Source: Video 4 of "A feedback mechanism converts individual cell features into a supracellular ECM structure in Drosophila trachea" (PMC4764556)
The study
The authors examine how tracheal cells of Drosophila embryos and larvae, their apical F-actin and the chitin-rich apical extracellular matrix lining the tube lumen relate to one another during development.

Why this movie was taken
It shows F-actin in a live embryo mutant for kkv, which encodes the chitin synthase; a wild-type embryo with the same marker was filmed for comparison. The marker is Utr-GFP (labels F-actin), expressed in tracheal cells with btl-GAL4. Lateral view; single panel, shown in grey, apparently inverted so that darker means more signal. The tube is probably the dorsal trunk, the main tracheal branch, but the caption does not name it. The methods give Z stacks every 5 min for 2-3 h, between stages 14 and 17; the file has 13 frames, and whether each is one time point is not stated. No clock or scale bar is visible in the first and last frames. The image area differs between these frames, with blank white margins.

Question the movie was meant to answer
How is F-actin arranged in tracheal cells of a kkv mutant over time, and does that arrangement change?

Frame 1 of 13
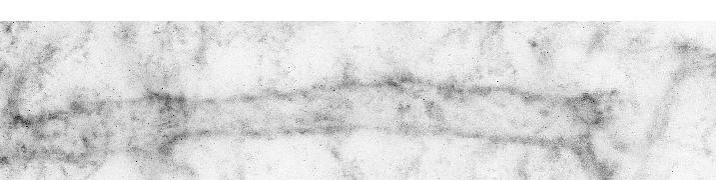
The tube is a tracheal branch, probably the dorsal trunk: a single-layered epithelium whose cells wrap around a lumen, with their apical faces inward. Utr-GFP binds F-actin without distinguishing its pools, so it reports the apical cortex, junctions and basal cortex together. In wild-type embryos, the apical cortex is known to assemble actin bundles that run around the tube as rings, continuous from cell to cell and matching the taenidial ridges of the cuticle. Chitin synthase, encoded by kkv, makes the chitin that first fills the lumen as a filament, helping keep its diameter even, and then contributes to the cuticle lining it. Removing kkv asks whether actin simply patterns the matrix, or also needs a chitinous matrix to organise itself.

At this point the mutant cells have built a continuous tube without chitin. F-actin follows both walls, where the epithelium is seen edge-on, and is denser at two sites where side branches appear to join, perhaps because junctions or fusion cells are concentrated there. Across the face of the tube the actin is patchy, and I see no regular rings. They may not have formed yet, or may be too faint to resolve here; one frame cannot separate these from a mutant defect. The tube widens gently mid-segment.

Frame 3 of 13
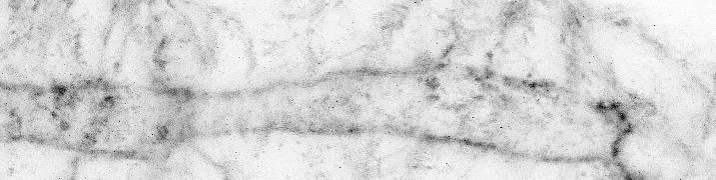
The mutant tube is dilating everywhere, but unevenly. Its diameter grows by roughly 60% in the half of the segment toward the dense actin site at the far end, by about 40% on the other side of the near dense site, and by only about a fifth in the neck beside that site. The two sites move only slightly apart, so this is dilation rather than a change in magnification. Dilation itself is not the defect: the wild-type tube filmed with the same marker also widens, but as a more even cylinder. In wild-type tubes the luminal chitin filament is known to coordinate diameter growth along the branch. Without it, apical expansion, probably driven by secretion and membrane growth, may swell more wherever the wall yields most.

At the far site, diffuse F-actin has sharpened into a dense, curved line crossing the tube toward the branch below. It could be a junctional or fusion-cell boundary strengthening, or simply coming into better focus. Elsewhere the tube face carries scattered patches and clumps, still without regular rings, though ring assembly may come later.

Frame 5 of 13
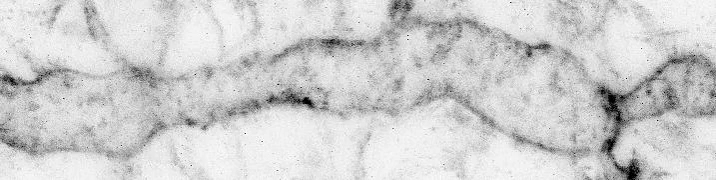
The chitin-less tube is turning from a gently uneven cylinder into a line of broad swellings and shallow constrictions. It still widens along its whole length: the bulge before the dense far site grows by about a quarter at its widest, and the wall beyond the near neck, the wall before it and the neck itself each by roughly a fifth. The neck therefore stays narrow because it started narrow, not because it refuses to expand. The lower wall now also kinks inward mid-segment. This matches other work, where kkv mutants show dilations and constrictions along the dorsal trunk (PMC4305360), and probably means that apical growth continues without a luminal filament to even it out along the branch.

The far site now looks more like a tight joint between two tube segments, with a side branch leaving below: the next segment has become clearly visible beyond it, though partly through a focus shift. F-actin is dense across this joint, perhaps at fusion-cell junctions that resist expansion. Another dense actin stretch has appeared along the lower wall and persisted, possibly local cortical thickening or a junction in profile. The tube face still shows only scattered patches, with no regular rings.

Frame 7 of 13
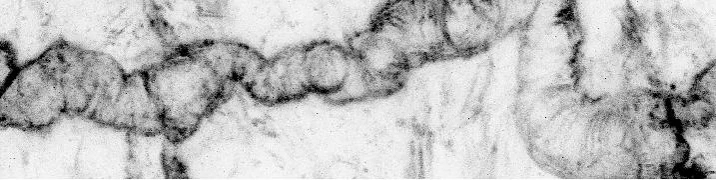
The chitin-less tube stops dilating in its near stretches and now lengthens and buckles. The near neck narrows by about 30% and the stretch before it by about 20%, while the path along the tube from that neck to the far joint grows by roughly a quarter, an estimate because part of the crest leaves the imaged area. The two ends stay about as far apart as before, so the added length is thrown into folds: the mid-segment kink first sharpens, then the near stretch breaks into short bulges, and the far bulge becomes a loop hanging beside its joint. Apical growth is probably being directed into length without luminal chitin to restrain it, though embryo movement may exaggerate the bending.

F-actin accumulates strongly at the same time. Signal on the tube face, level until now, more than doubles above its surroundings, and the walls darken too. A few lines cross the tube, perhaps cell junctions or folds. Finer, closely spaced transverse streaks appear in the crest, and fainter ones fan across the bend of the far loop. They could be the first parallel actin bundles, forming without chitin, or wrinkles of a surface crowded along its axis. I cannot trace them as continuous rings from cell to cell. Actin at the far joint is now a compact bar, consistent with a reinforced junction.

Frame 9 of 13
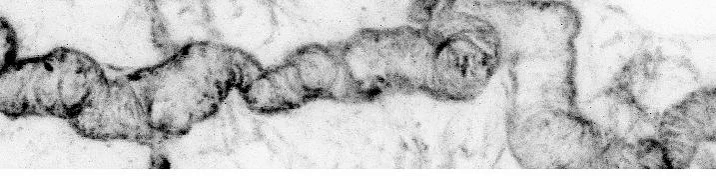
The chitin-less tube is now mainly contorting rather than widening: its near stretches keep roughly the same calibre, but the crest has come into view as a round profile with nested arcs, as if the tube turns toward or away from us there. Beyond it, a squared-off bend drops into the far loop. Excess apical surface is probably being taken up as folds and coils. The far joint keeps its distance from the near neck but has sunk toward the loop's low side, so it is not fully fixed, though embryo movement may contribute.

F-actin on the tube still brightens slightly at first and shows more transverse texture. Streaks become conspicuous in the stretch before the near side branch, then partly give way within one frame to broader curved lines, while closely spaced streaks appear in the segment beyond the joint. These are local parallel arrays without chitin, but they are coarse, uneven and short-lived, so wrinkles of a compressed wall explain them as well as actin bundles do. In other work, kkv mutants lack regular actin rings and show an aberrant pearling pattern instead (PMC10597583). The short, thick bars inside the round profile persist but may be folded apical cortex, where overlapping membrane mimics bundles.

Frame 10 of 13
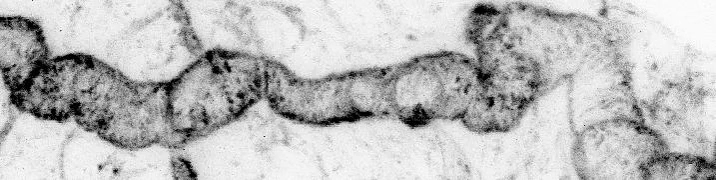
The chitin-less tube is changing how it folds rather than simply folding further. The sharp notches of the near stretch relax, although the lumen at the near neck barely widens, and the short bulges beyond it merge into a smoother, gently curved tube. The crest instead doubles over, so its limbs overlap in a compact, actin-dense fold, and the far loop stays bent. Some of the earlier buckling was therefore reversible, as expected of a compliant wall that takes up surplus surface wherever it bends most easily, probably pushed by embryo movement.

F-actin keeps accumulating without advancing toward rings. The near stretches' transverse streaks mostly give way to dots and clumps, while faint parallel streaks remain across the far limb. Either the arrays are unstable without chitin, or another depth of the wall is now in view. The bars in the round profile are no longer recognisable, which favours folded cortex over stable bundles. Two dense patches on the lower wall, already present but small in the previous frame, more than double in extent below paler rounded areas. They are probably cortical accumulations, perhaps like the large actin condensates described in chitin-deficient tracheae (PMC10808230), though wall folds could add to them.

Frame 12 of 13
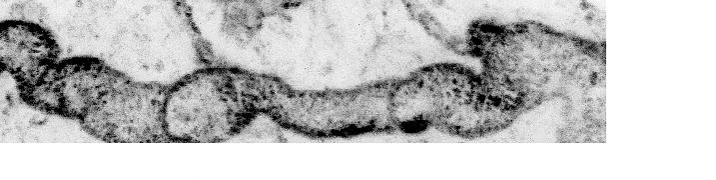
The chitin-less tube largely holds its contorted shape over this interval: the near stretches keep their bulges, shallow necks and calibre. The doubled-over crest loosens a little as its overlapping limbs spread apart. Beyond it, the far loop first opens: its round profile disappears and the limb runs on as a straighter, broad tube still faintly streaked across, before it leaves the imaged area. Surplus wall is therefore still shifting between folds at that end.

F-actin becomes more concentrated in places without becoming more ordered, while the tube face as a whole no longer brightens relative to its surroundings. The two dense patches along the lower wall persist and darken, although the smaller pale area above one of them fades. This favours real cortical accumulations over passing folds, though overlapping wall could still contribute. A curved actin line beside the near side branch sharpens around a paler bulge, probably the boundary between two tube segments, since the wild-type tube has a similar line across it beside its branch. The transverse line in the next neck disappears, as a fold would when it opens. Across the tube face, dots and short streaks make a coarse, uneven mesh. I see no regular rings continuing from cell to cell.

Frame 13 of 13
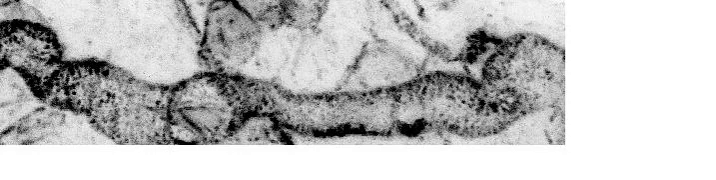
The chitin-less tube ends with its irregular shape largely settled: the near stretches keep their shallow necks and, within about a tenth, their calibre, and only the crest still shifts, its far limb rounding into a dome behind a curved actin line, probably a fold edge. Surplus wall therefore seems to stay stored in bends rather than being evened out.

F-actin has become finer in texture but not more ordered. Short, closely spaced streaks stand roughly across the tube axis along parts of the upper wall, while the tube face remains dotted without a preferred direction. The streaks may be short actin bundles or small wrinkles, and they do not join into rings spanning cells. By contrast, the wild-type tube filmed with the same marker ends with fine parallel rings across its face, so rings can be seen in this kind of recording, and their absence is consistent with the chitinous matrix helping to organise actin. Both dense lower-wall patches persist, again favouring stable cortical accumulations. Outlines of cells outside the tube become more prominent, and the oblique lines across the paler bulge run on past its edge, so they probably belong to overlying cells rather than to the tube; a changed focal depth may also contribute to the finer texture.

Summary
The tracheal tube is an epithelium wrapped around a lumen. Its apical actin normally bundles into rings that match the taenidial ridges, while luminal chitin helps keep its diameter even. Without chitin synthase, the cells still hold a continuous tube, but its shape becomes irregular. There is no clock and the frame interval is not stated, so I give times as frames.

In frames 1-5 the whole tube dilates, unevenly: roughly 45% at the near neck and nearly 80% in the half before the far joint. In frames 6-9 the near stretches narrow (the neck by about 30%) while the path from near neck to far joint lengthens by roughly a quarter or more between ends that stay equally far apart, so the tube buckles into bulges, necks and a far loop. In frame 10 the near folds partly relax while the crest doubles over, in frame 11 the far loop opens before leaving view, and by frames 12-13 the visible shape has largely settled.

F-actin starts patchy and level, then accumulates: signal on the tube face more than doubles between frames 5 and 7 and is about fourfold by frame 10. Transverse streaks come with this rise, then mostly give way to dots and short streaks. Embryo movement, folding and focus changes probably contribute to both bending and texture.

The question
Largely answered for this embryo. F-actin arrangement does change: scattered patches on a smooth-walled tube (frames 1-5) give way to strong accumulation with local, roughly transverse streaks (frames 6-9), then mainly dots and clumps (frames 10-12), with short streaks along parts of the upper wall at the end. In no frame can I follow regular rings from cell to cell. The wild-type movie with the same marker widens evenly into a nearly straight-walled tube, and in its last frames actin rises and fine parallel rings appear across the face. The mutant therefore accumulates actin but does not order it, consistent with the chitinous matrix feeding back on actin, and with other reports that kkv mutants lack regular rings (PMC10597583). Whether the transient streaks are bundles that collapse or wrinkles of a crowded wall cannot be told, nor whether rings are merely late, because the stages of the two embryos are not matched frame by frame.

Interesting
1. A dense F-actin stretch lies on the lower wall beyond the near neck from about frame 4, probably the same region throughout; two patches are distinct by frame 9, more than double by frame 10 and persist to frame 13. They may be cortical accumulations, perhaps like the large actin condensates described in chitin-deficient tracheae (PMC10808230), or overlapping folds. Fairly sure they are real, unsure of cause. Test: image Utr-GFP with a membrane marker and myosin in 3D.

2. The near stretches stop widening and narrow just as actin accumulates and the tube lengthens (frames 5-7), whereas the wild-type tube keeps its width. Rising cortical contraction could squeeze the tube, or growth could be diverted into length. Sure of the timing, unsure of cause. Test: block myosin activity in kkv tracheae and see whether narrowing and lengthening still occur.

3. The near notches and bulges partly smooth out by frame 10 while the crest folds. Surplus wall may shift between bends, implying a compliant tube without fixed local shape. Moderately sure, since embryo movement could push the tube. Test: track cell outlines in 3D in muscle-paralysed kkv mutants, measuring apical area and tube length.

